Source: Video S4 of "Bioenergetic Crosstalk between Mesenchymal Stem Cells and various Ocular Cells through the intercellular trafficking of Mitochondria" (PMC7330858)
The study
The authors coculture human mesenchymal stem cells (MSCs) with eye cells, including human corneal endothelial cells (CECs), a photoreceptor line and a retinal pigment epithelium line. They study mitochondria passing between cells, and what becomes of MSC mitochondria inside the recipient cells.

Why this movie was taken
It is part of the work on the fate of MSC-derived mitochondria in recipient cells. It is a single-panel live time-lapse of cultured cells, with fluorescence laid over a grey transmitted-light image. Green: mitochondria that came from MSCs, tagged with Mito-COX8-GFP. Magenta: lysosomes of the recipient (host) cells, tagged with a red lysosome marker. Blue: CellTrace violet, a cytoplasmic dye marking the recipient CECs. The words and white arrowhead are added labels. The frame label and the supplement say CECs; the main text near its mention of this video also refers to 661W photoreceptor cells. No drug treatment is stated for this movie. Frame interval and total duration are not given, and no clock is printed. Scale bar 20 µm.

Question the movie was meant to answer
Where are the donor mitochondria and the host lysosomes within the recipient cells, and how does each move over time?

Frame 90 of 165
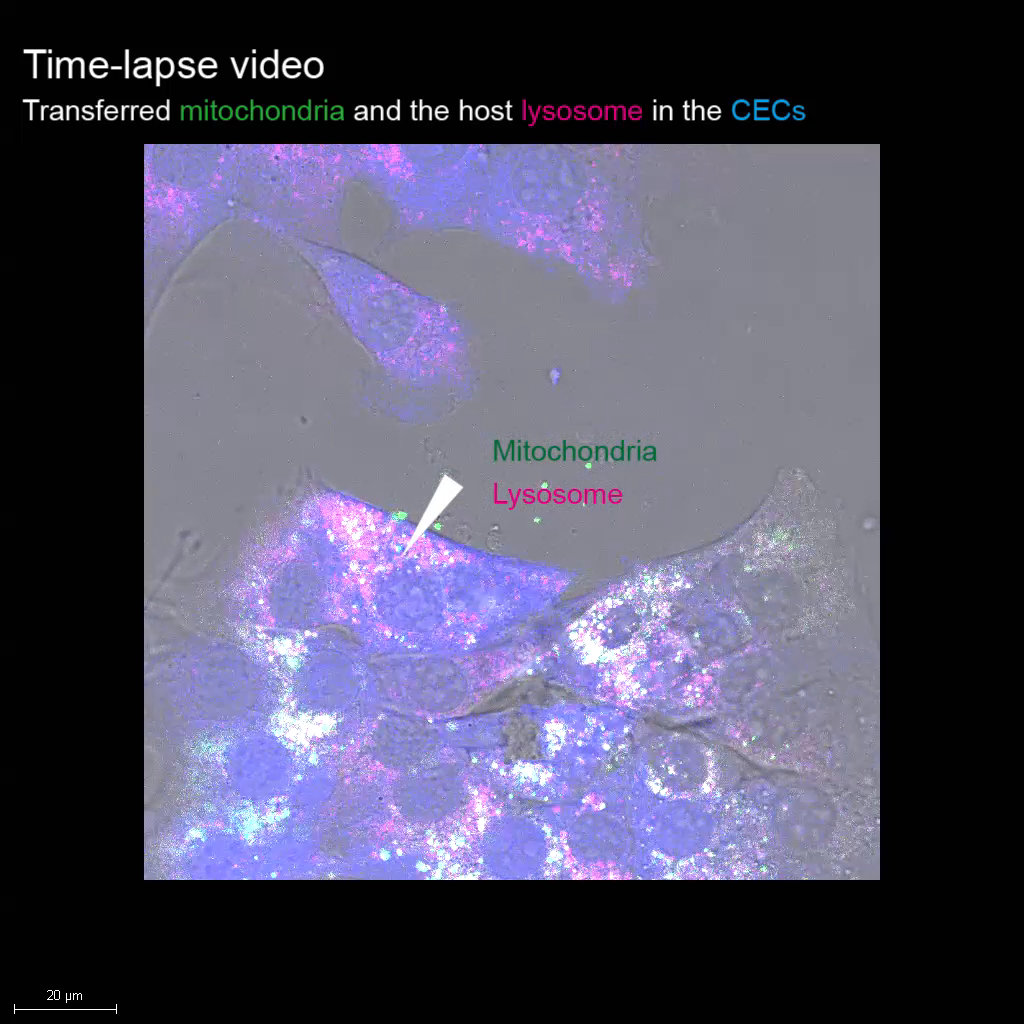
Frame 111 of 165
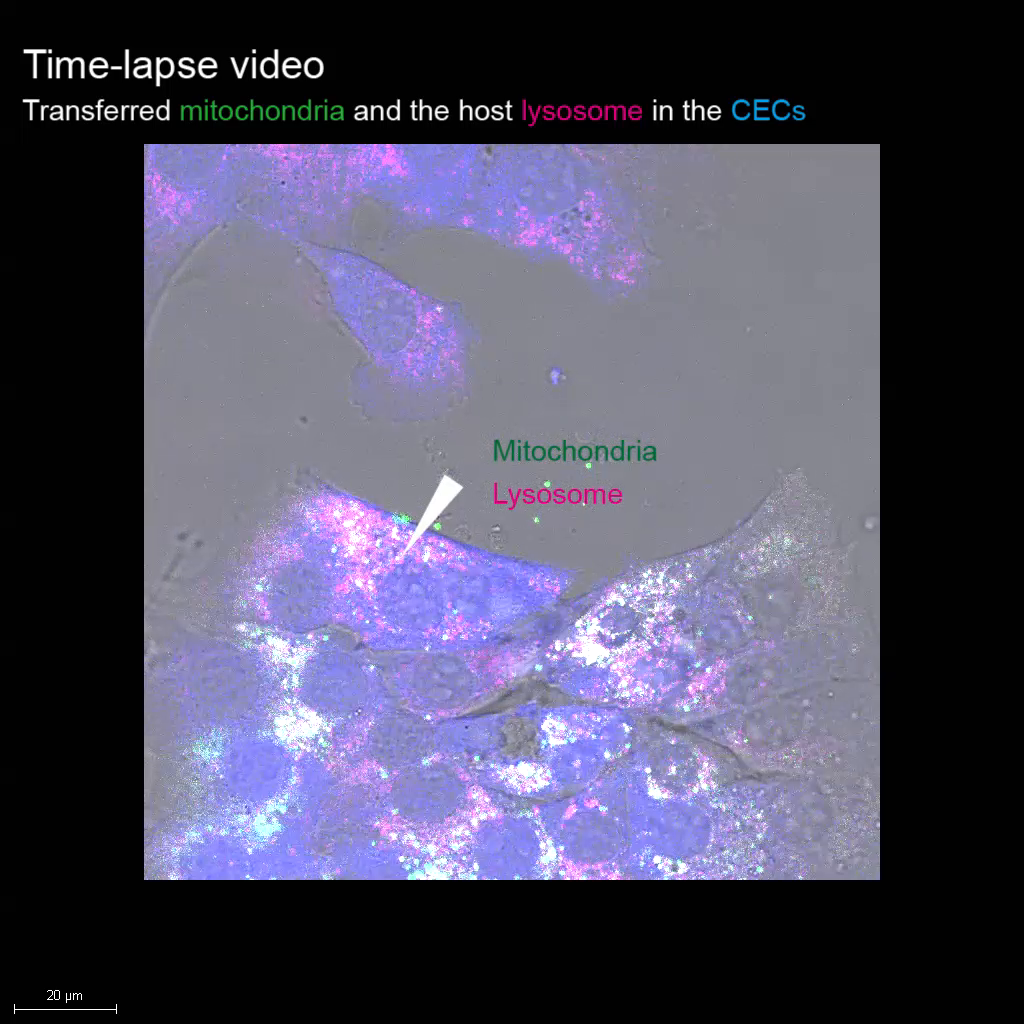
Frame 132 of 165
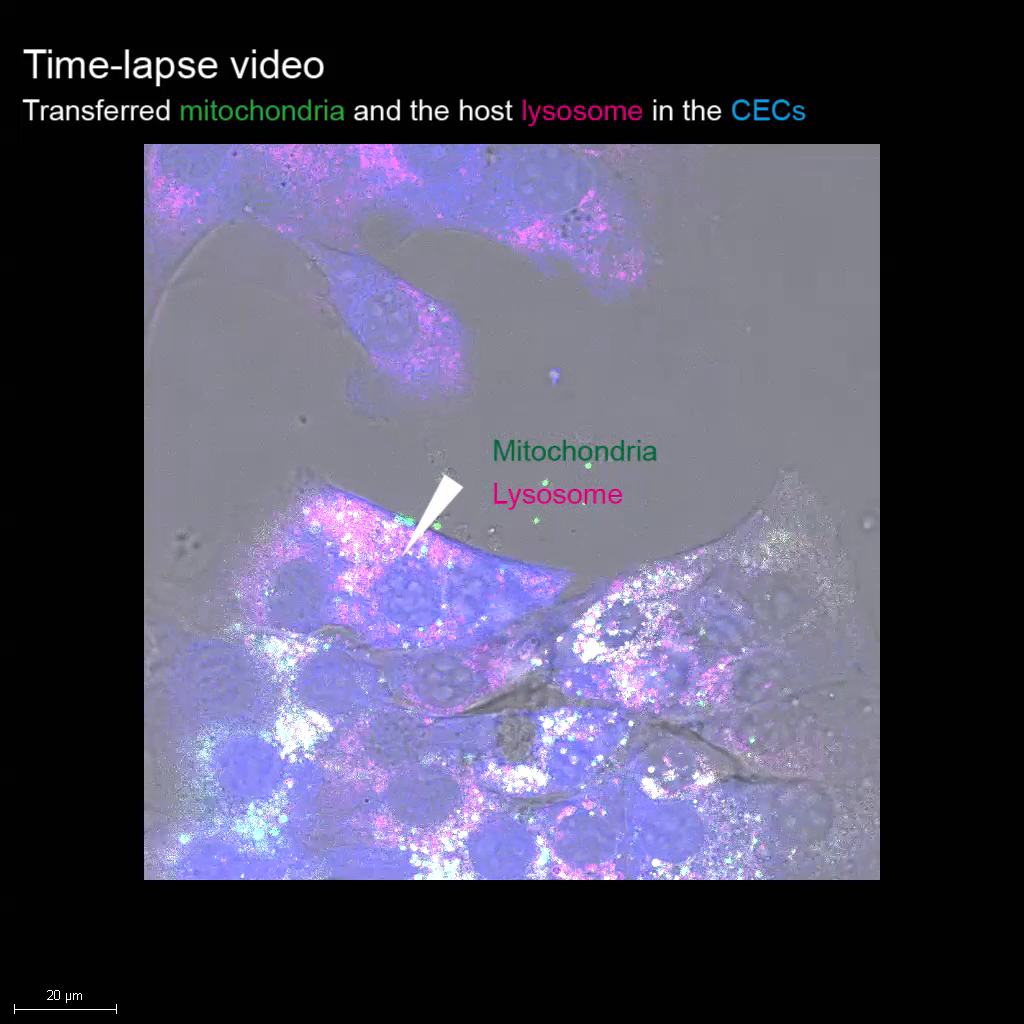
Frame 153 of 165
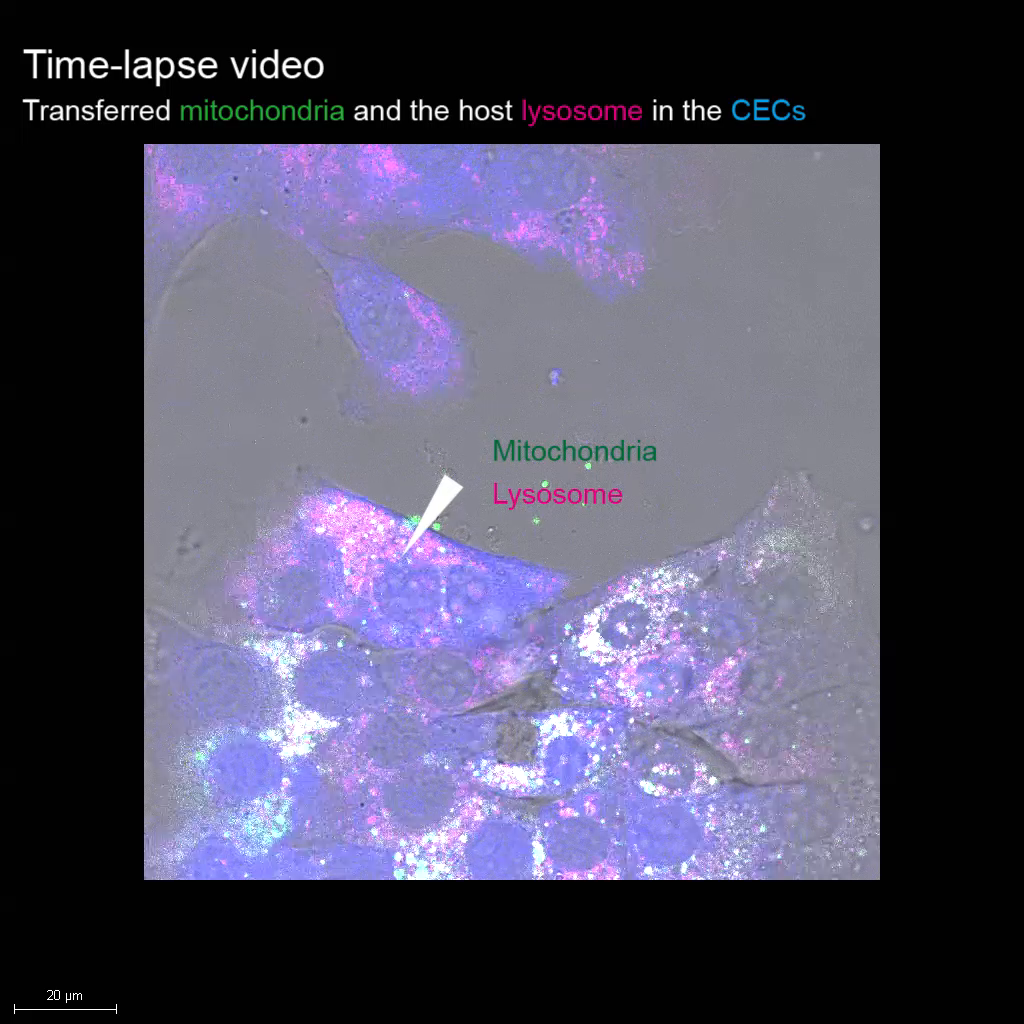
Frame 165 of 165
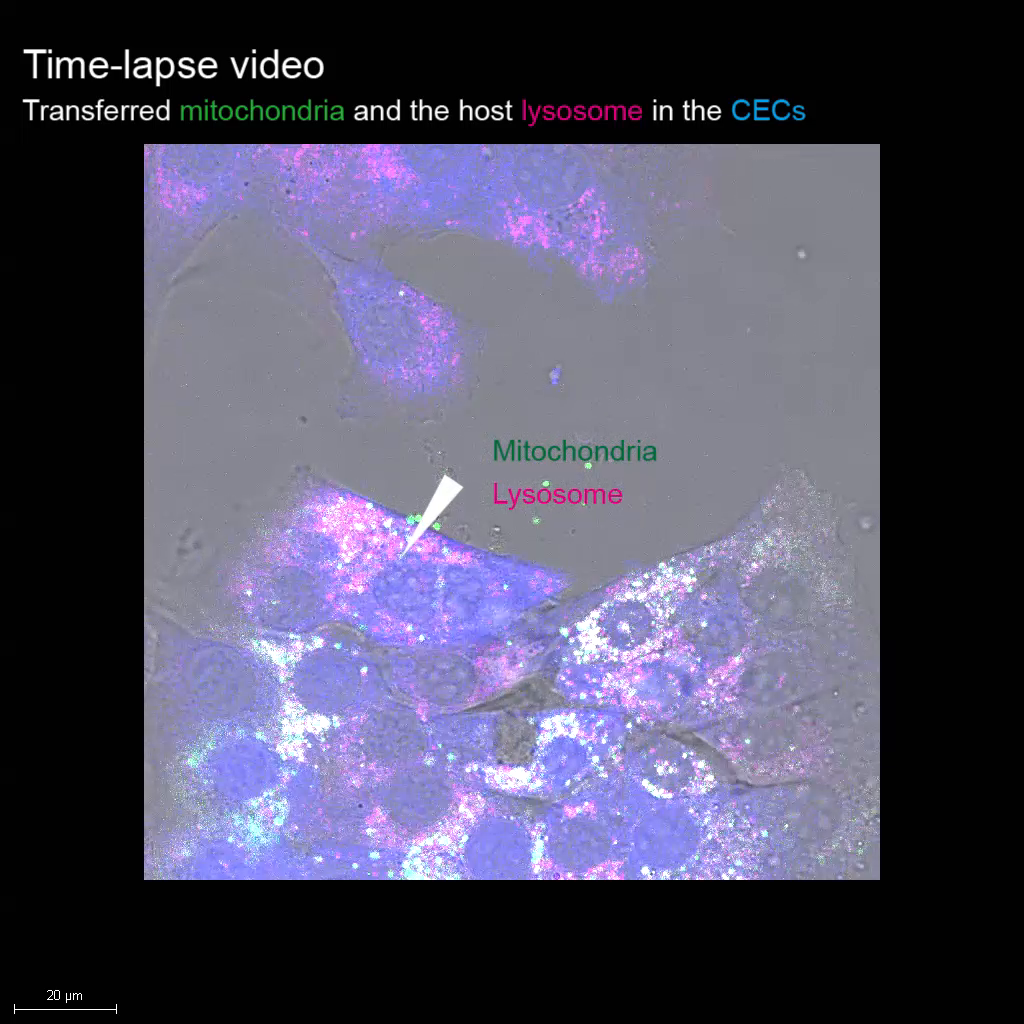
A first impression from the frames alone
Donor GFP falls in one lysosome-rich pool while the lysosome signal largely holds. Seen: the mixed bright spots in this pool become fewer and the pool looks more lysosome-dominated late in the movie. My earlier notes estimated a GFP fall of about a quarter, against a tenth for lysosomes, with the rest of the group nearly level. Known: GFP is quenched in acidic lysosomes. Inference: this may be the one place where acidification or degradation of donor mitochondria is caught in progress. A local change in focus or departure of the GFP objects is also possible, and the fall was not smooth.

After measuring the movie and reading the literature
Donor mitochondrial glow dips slightly in one cell
In one cell of one movie, the green donor-mitochondria signal in a lysosome-packed area dips by about a tenth late on while the lysosome signal stays level, and this single-slice, clipped overlay cannot tell digestion from organelles drifting out of the slice.

The question is whether one lysosome-packed region of a recipient cell is caught digesting mitochondria received from stem cells. The deciding tests, a z-stack and a pH-controlled tandem tag, cannot be run on this file, so the cause stays untested.

What is seen is a local dip in 1 cell of 1 movie. Comparing frames 146-160 with 116-130, displayed green signal in the pool falls to 0.89 while lysosome signal stays at 1.00. Green spots fall from about 30 to 22, then recover to about 25. The reader's 'quarter' describes spots, and the lysosomes did not lose a tenth. Pool GFP had risen beforehand, so the loss relative to the start is 4%. None of 9 separate areas dips likewise, so it is local and not general bleaching.

Digestion is not established. If mitochondria were quenched where they sit, single spots should dim in place; 55 tracked spots show a median change of zero. That test is weak: an injected fade near the real loss rate was barely detectable, and the 29 unsaturated spots showed -0.33% per frame, close to the pool's loss. Across the whole marked cell, lysosome spots decline along with green ones, suggesting objects blurring or leaving the slice. Against that, the pool's total lysosome signal is flat and transmitted-light sharpness shows no consistent focus change. In movie S5, one cell's GFP falls about 99% and returns to about 80% of its start, so lost GFP can come back; but lysosome signal fell there too, so S5 warns rather than proves. I corrected an earlier S5 figure contaminated by the arrowhead. The tag is copGFP, which I recall as acid-tolerant but could not verify.

The paper does not report this dip. It uses the video to say donor mitochondria and host lysosomes are independent (r = 0.025) with no digestion by 48 h, and places lysosomal overlap around day 8. Overlay pixels correlate at about 0.7 in the pool; shared grey and clipping inflate that, so I do not offer it as a refutation. Lysosomal disposal of transferred mitochondria is known with better reporters (PMC13340441) and in heart cells (PMC5727261).

Verdict: a small, real, local dip of uncertain cause; most likely movement out of the imaged plane (about 60%, inferred), with digestion or quenching possible (about 20%).

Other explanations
1. Quenching or digestion in host lysosomes, about 20%. For: pool GFP lies almost wholly on lysosome-positive pixels (pixel correlation about 0.72; green-only pixels 0.19% to 0.03%); GFP falls while lysosome signal holds; GFP in the brightest lysosome bin falls 188.7 to 182.8; the effect is local (0 of 9 elsewhere); unsaturated spots -0.33% per frame. Against: GFP was already bright on lysosome-positive pixels at frame 1; no fading of tracked spots overall; partial rebound; the left cell, with stronger overlap (r about 0.94), loses GFP and lysosome signal together. The tag is copGFP, which I recall, untested, as acid-tolerant. The fading test is under-powered: an injected 0.5% per frame fade gave -0.46 with SEM about 0.24, and the pool loses about 0.4% per frame.

2. Clipping and display, about 10%. Many spots saturate in both channels, so a flat lysosome total can hide a fall.

3. Hiding under the arrowhead or exit across the cell edge, about 8%. GFP beside the arrow rose slightly (22.4 to 25.8 and 24.5); no exit was seen.

4. General bleaching, about 2%. Against: steady dot d1 and level areas.

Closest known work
PMC7330858 (source, opened): same cells and labels; donor GFP weakens over days and overlaps host lysosomes around day 8. Differs: days, not within one movie, and it denies digestion by 48 h.

PMC13340441 (opened, passages; nearest for mechanism): transferred mitochondria end in lysosomes ('trans-mitophagy'), shown by CLEM and a degradable tag not quenched by acid, because EGFP is quenched in lysosomes. Different cells and a proper reporter.

PMC5727261 (opened, passages): GFP-labelled exogenous mitochondria in RFP-labelled endosomes and lysosomes of heart cells within 0.5-4 h; most escape, some are degraded. Differs: free isolated mitochondria.

PMC6961211, PMC11864615 (search abstracts only): tandem reporters for lysosomal delivery.

Left as new: only an unexplained 11% dip in 1 cell.

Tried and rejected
My first S5 measurement included the white arrowhead and wrongly gave GFP returning above its start and ratios up to 0.84; a check excludes it and replaces those numbers. Fixed pool and whole-cell regions and a lysosome-following region all fall in GFP late on. Overlapping tiles were supplemented with 9 non-overlapping areas, which make the dip look more local, against my reading of a routine fluctuation. Spot tracking with injected fade: under-powered at the observed size. Transmitted-light sharpness: inconclusive. Bleaching: rejected. Search for copGFP acid tolerance: nothing found.

